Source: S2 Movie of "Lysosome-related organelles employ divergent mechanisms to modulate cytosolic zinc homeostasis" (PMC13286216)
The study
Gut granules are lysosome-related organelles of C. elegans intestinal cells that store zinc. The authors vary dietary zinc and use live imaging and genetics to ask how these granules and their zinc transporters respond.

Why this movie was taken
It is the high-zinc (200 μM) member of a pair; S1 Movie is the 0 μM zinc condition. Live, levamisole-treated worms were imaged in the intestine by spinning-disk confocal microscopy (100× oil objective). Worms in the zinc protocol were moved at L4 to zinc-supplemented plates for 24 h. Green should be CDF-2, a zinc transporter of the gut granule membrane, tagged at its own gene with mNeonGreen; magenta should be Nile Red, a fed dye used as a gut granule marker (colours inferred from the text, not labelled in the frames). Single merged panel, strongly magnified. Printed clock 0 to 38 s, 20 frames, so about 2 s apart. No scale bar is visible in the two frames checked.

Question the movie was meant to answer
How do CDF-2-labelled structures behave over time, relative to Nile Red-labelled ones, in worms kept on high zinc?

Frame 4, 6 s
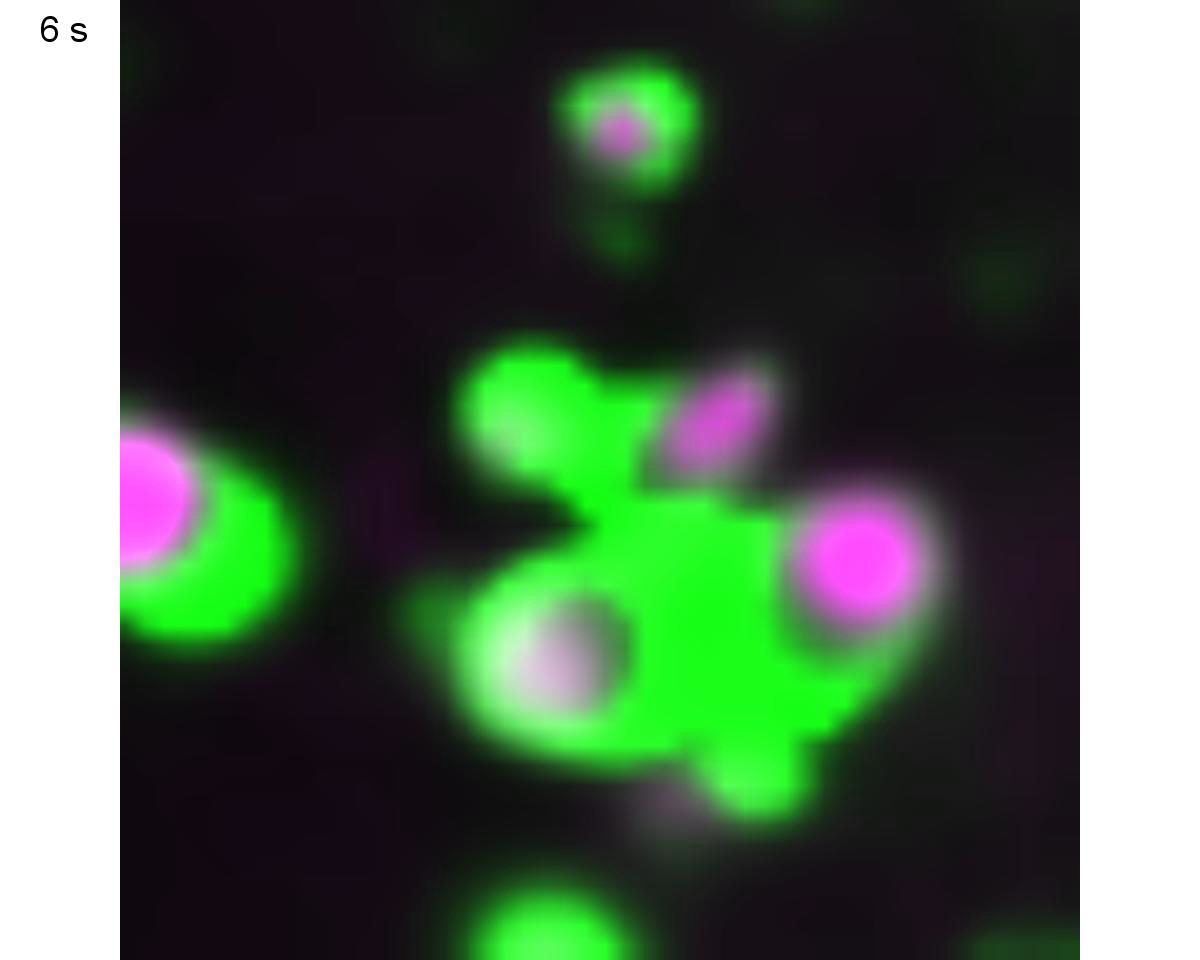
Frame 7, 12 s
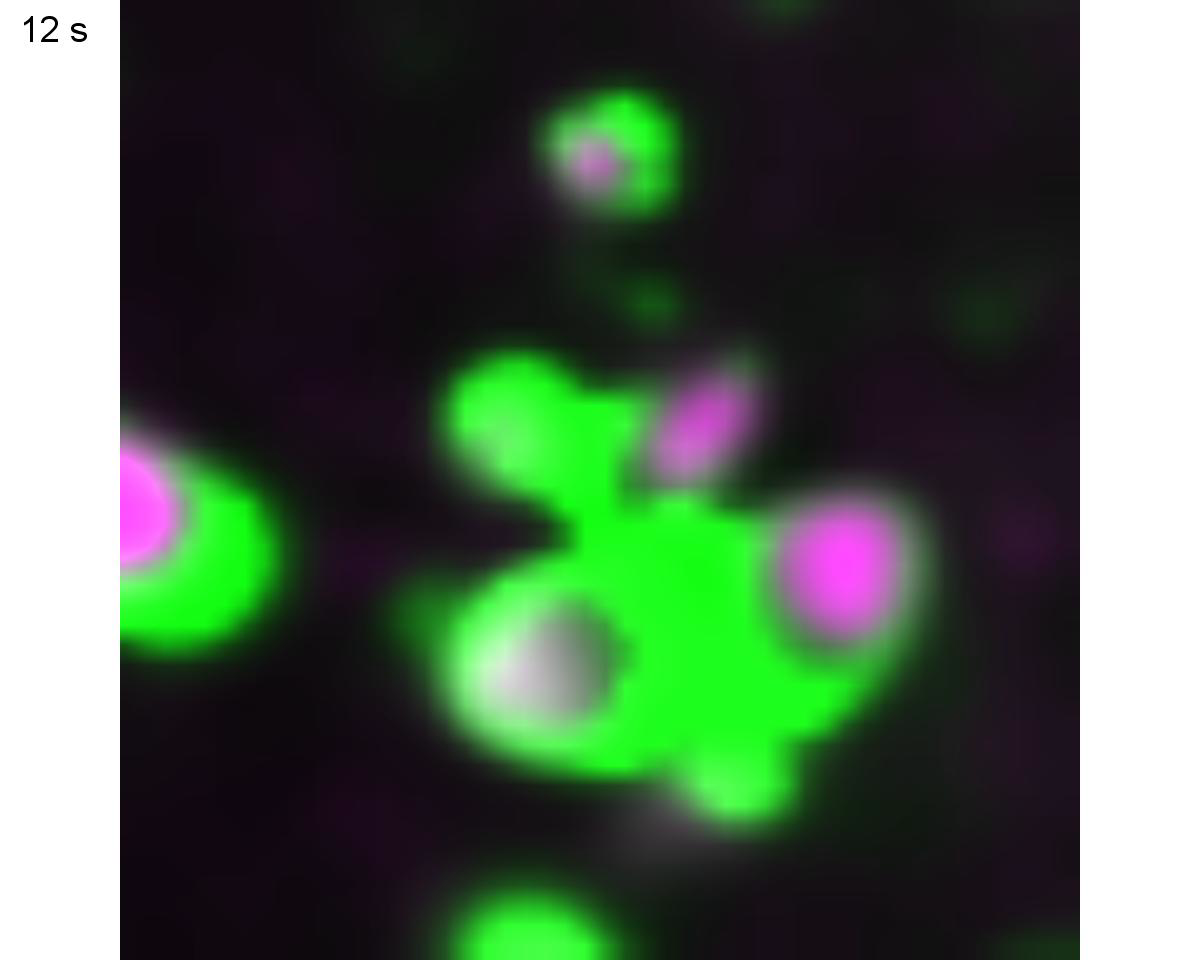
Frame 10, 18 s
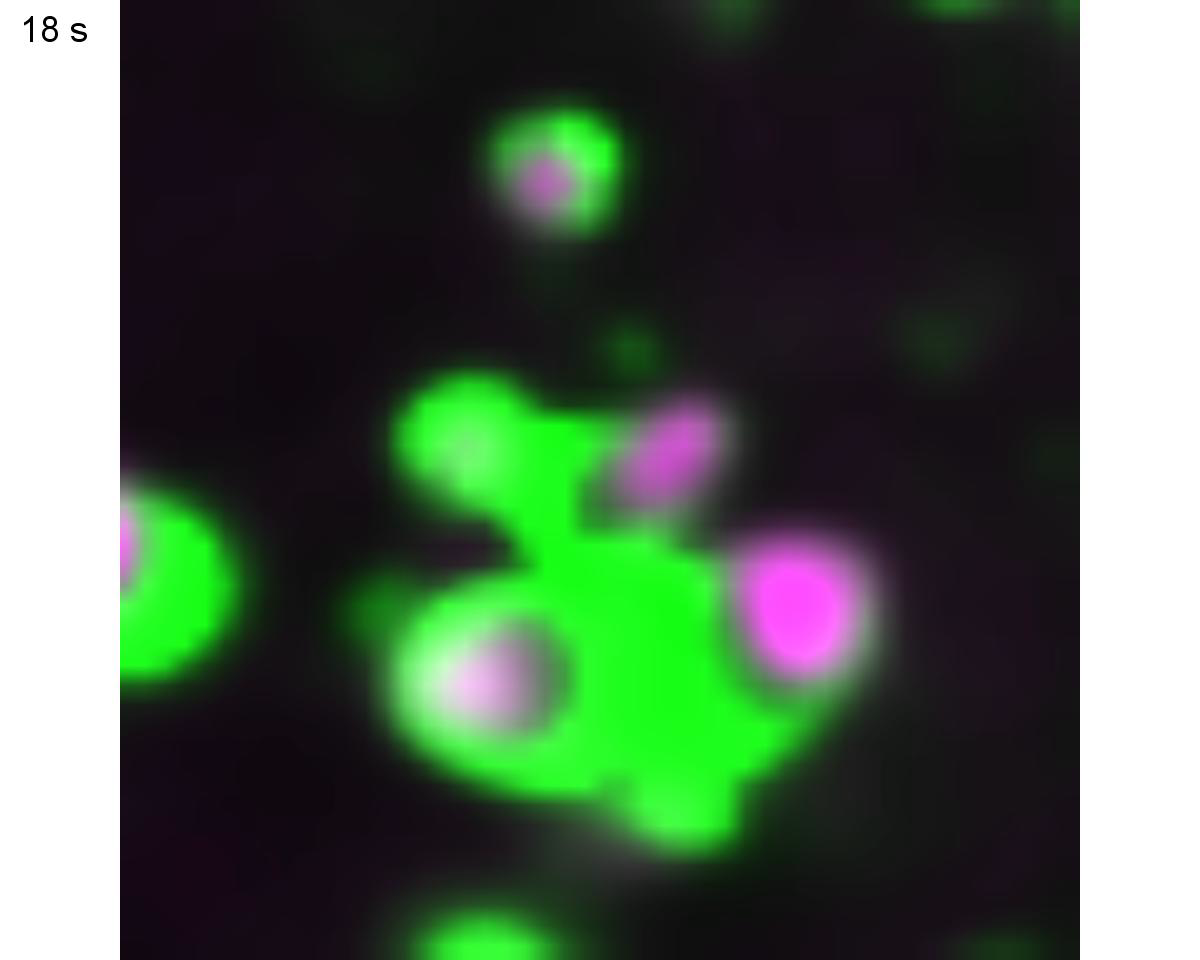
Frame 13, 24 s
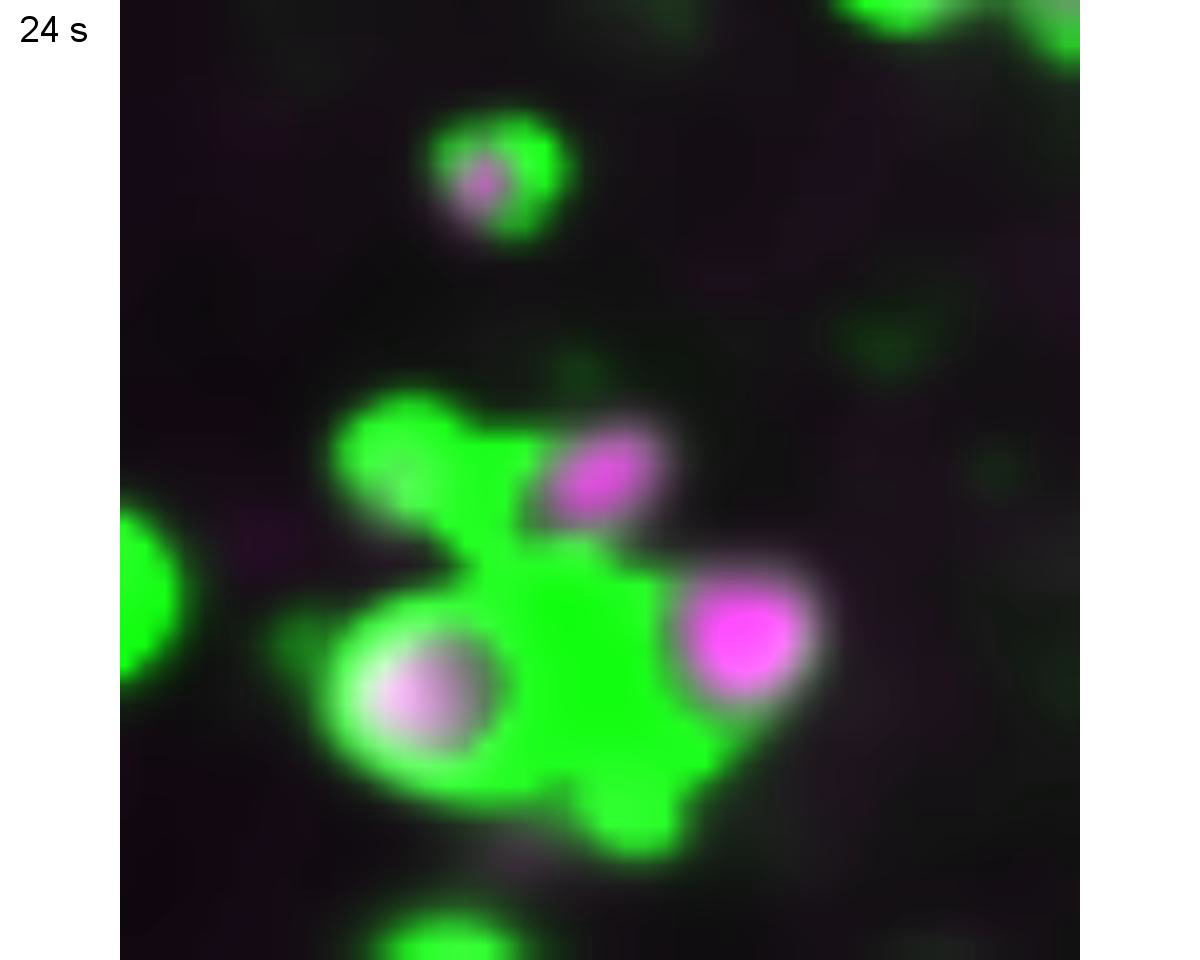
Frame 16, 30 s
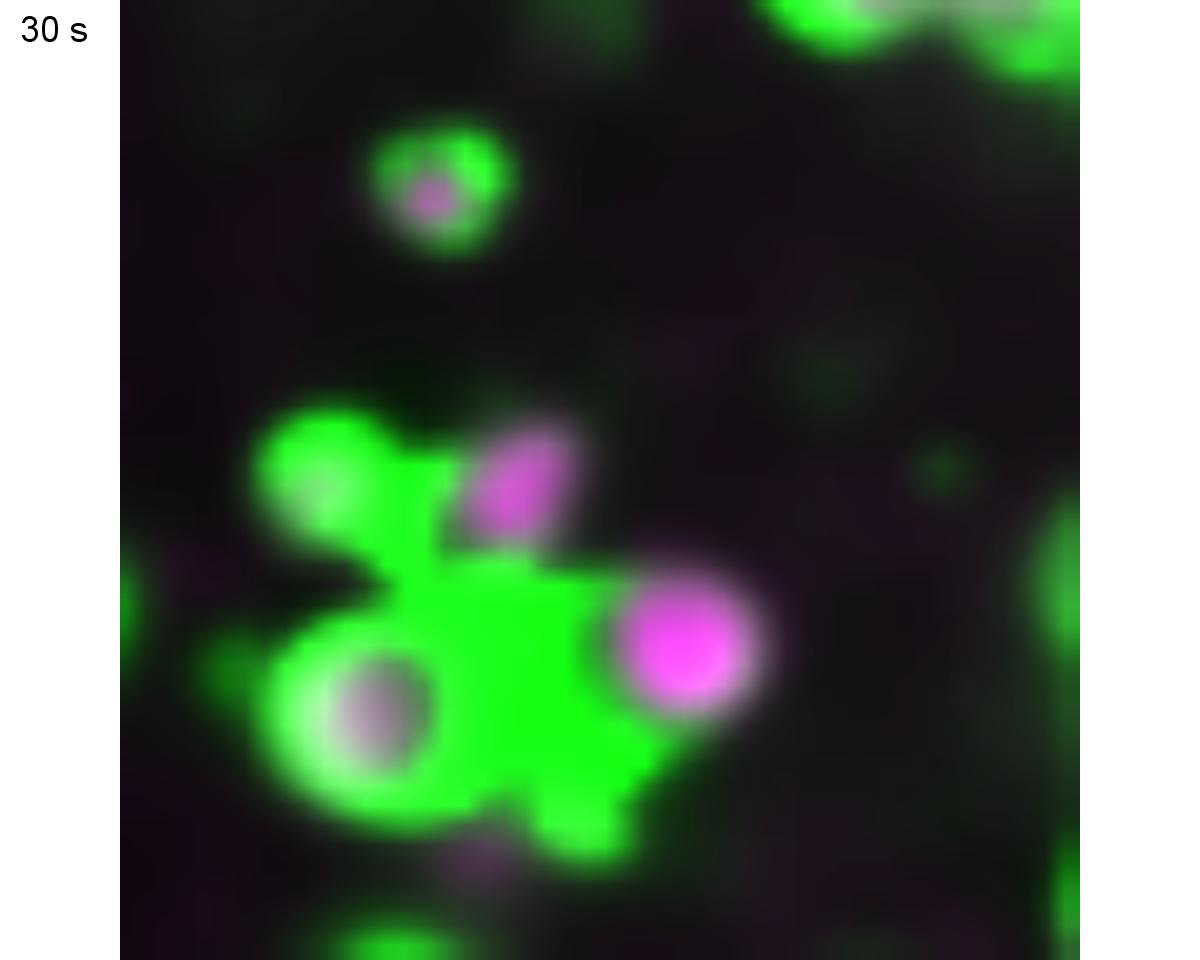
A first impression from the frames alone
A CDF-2-only body crosses to the cluster, then holds at a fixed stand-off for about 10 s before it is lost at the margin. Seen: from 6 to about 16 s the body closes on the cluster. From about 16 to 26 s, once shared drift is discounted, it keeps almost the same offset from the cluster, near the slender pocket, with a dark gap between. It then fades, a dim bump sits at the margin at 30-32 s, and the bump is gone by 34 s. Other faint CDF-2 puncta in the open cytoplasm mostly drift with the field, so this body is the exception. The earlier notes called this stop-and-go movement; approach followed by arrest at a set distance fits capture by a tether better than repeated motor pauses. Established: earlier work described CDF-2-positive, LysoTracker-negative vesicles in excess zinc and proposed that they fuse with the expansion compartment. Inference: this could be the tethered stage of such a delivery, on the side of a Nile Red pocket rather than a CDF-2 lobe. Focus loss remains possible.

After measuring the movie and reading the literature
Small zinc-transporter vesicle travels, then stops beside granules
In one high-zinc worm gut cell, one tiny vesicle carrying a zinc transporter moved about 0.8 micrometres to a group of zinc-storing granules, stayed next to it for about 10 seconds and then could no longer be told apart from its edge; the movie cannot show whether it was held there or simply stopped.

What cannot be settled comes first. A tether needs evidence of a link, from z-stacks or tethering mutants, and delivery needs unsaturated or photoconverted CDF-2. Neither exists here, and the substitute test, how tightly the body is held, came out against a specific tether.

Gut granules in worms fed high zinc enlarge, and small bodies carrying the zinc transporter CDF-2 without Nile Red appear. The first reader proposed that one crosses to a granule cluster and is captured at a fixed distance.

The run and the stop are seen, in 1 of 3 traceable CDF-2-only puncta in this movie and 0 of 1 in the 0 μM movie. After drift removal the body steps 451 nm between 4 and 6 s, then covers 770 nm in 10 s on a nearly straight path, then moves only 49 nm net from 16 to 26 s. It was also still at 0-4 s beside the small granule, so stop-and-go describes it fairly.

The stand-off is weaker. The gap is not dark, and the undisturbed cluster margin plus one blurred spot reproduces the profile; the cluster is saturated, so the true distance is unknown. The body creeps inward at 7.8 ± 3.7 nm/s, about 2 SE. After 26 s the result depends on the reference: against the margin before arrival a shoulder remains to the end, against the later margin the extra signal is gone by 34 s. The pocket also shifts then.

Is it captured? The hold's spread of 44 nm lies within the range of the small granule about 3 µm away (median 49 nm) and of the 0 μM body (median 56 nm). Synthetic spots fixed to the cluster give 4-6 nm, whereas spots wandering 40 nm per frame give 27-37 nm, near the real body's 34 nm by the same finder. So docking (about 40%) is only slightly ahead of a passive stop (about 35%), with a focal-plane explanation at about 20%.

The source paper already marks this body in S1A Fig, skipping 12-20 s, and describes such events as trafficking and fusing, without a dwell time. Seconds-long docking with 7 s periodicity is known for endosomes in the same tissue, and CDF-2 vesicle fusion has been proposed. What is left as new is a single dwell of about 10 s. Cause, contact and fusion are untested, and nothing here extends beyond this one body.

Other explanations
1. Motor detachment or passive stop, no link (about 35%). For: also still at 0-4 s; hold no tighter than objects without a known link and like a slow random walk; most bodies here are nearly still, in a levamisole-treated animal. Against: the stop coincides with reaching the margin, but with 1 event that may be chance.

2. Body lies above or below the edge, or drifts out of focus (about 20%). For: single plane; amplitude rises and falls (43, 25, 26, 43 at 12-18 s); it vanishes as a separate peak at 28-30 s and partly returns at 32 s. Against: spot width stays near 20-24 px through the hold and the small granule changes little.

3. Display or drift artefact (about 2%). Against: two alignments agree, no repeated frames.

Remaining few percent: other causes. A long tether at a fixed stand-off is a sub-case that is neither shown nor excluded.

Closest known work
Nearest for the event: PMC13286216 (source, opened in passages): same body, presented as trafficking and fusing; the arrest is not described.

Nearest for the behaviour: PMC9359993 (opened in passages): in C. elegans intestine, Rab5, Rab10 and Rab11 vesicles dock on SNX1 sorting endosomes by FERARI-dependent kiss-and-run, with 7 s periodicity and an 18 s example. Same: small vesicle stays seconds at a larger organelle in this tissue. Differs: other organelles, many events, genetic test.

PMC13160143 (opened in passages): CDF-2-positive, LysoTracker-negative vesicles in excess zinc, hypothesised to fuse with the expansion compartment; unfused vesicles abound in hlh-30 mutants. No dwell found in those passages.

PMC13692797 (opened in passages): restates the vesicle-fusion model of Mendoza et al.; that paper itself was not found by search.

PMC8186482 (opened in passages): tethering precedes late endosome-lysosome fusion in HeLa cells.

Left as new: one measured dwell of about 10 s for a CDF-2-only body beside a gut granule cluster.

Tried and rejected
Gaussian fits failed in frames 3, 8 and 15-17; a centroid tracker replaced them. One registration script crashed and was rewritten. In a check synthetic fixed spots failed at 2 of 3 sites near the margin; repeated at the hold site in body-free frames with a better spot finder, fixed spots were recovered to 4-6 nm. In one wandering condition 1 of 12 synthetic runs was lost. A margin-contour trace was erratic and dropped. My first wording, that body and cluster probably touch, was weakened: blur alone explains the filled gap and cluster saturation hides its true edge. The claim that the body fades at the margin was weakened too, because the answer depends on which margin is used as reference. A faint tail toward the small granule at 10-18 s was not measured.

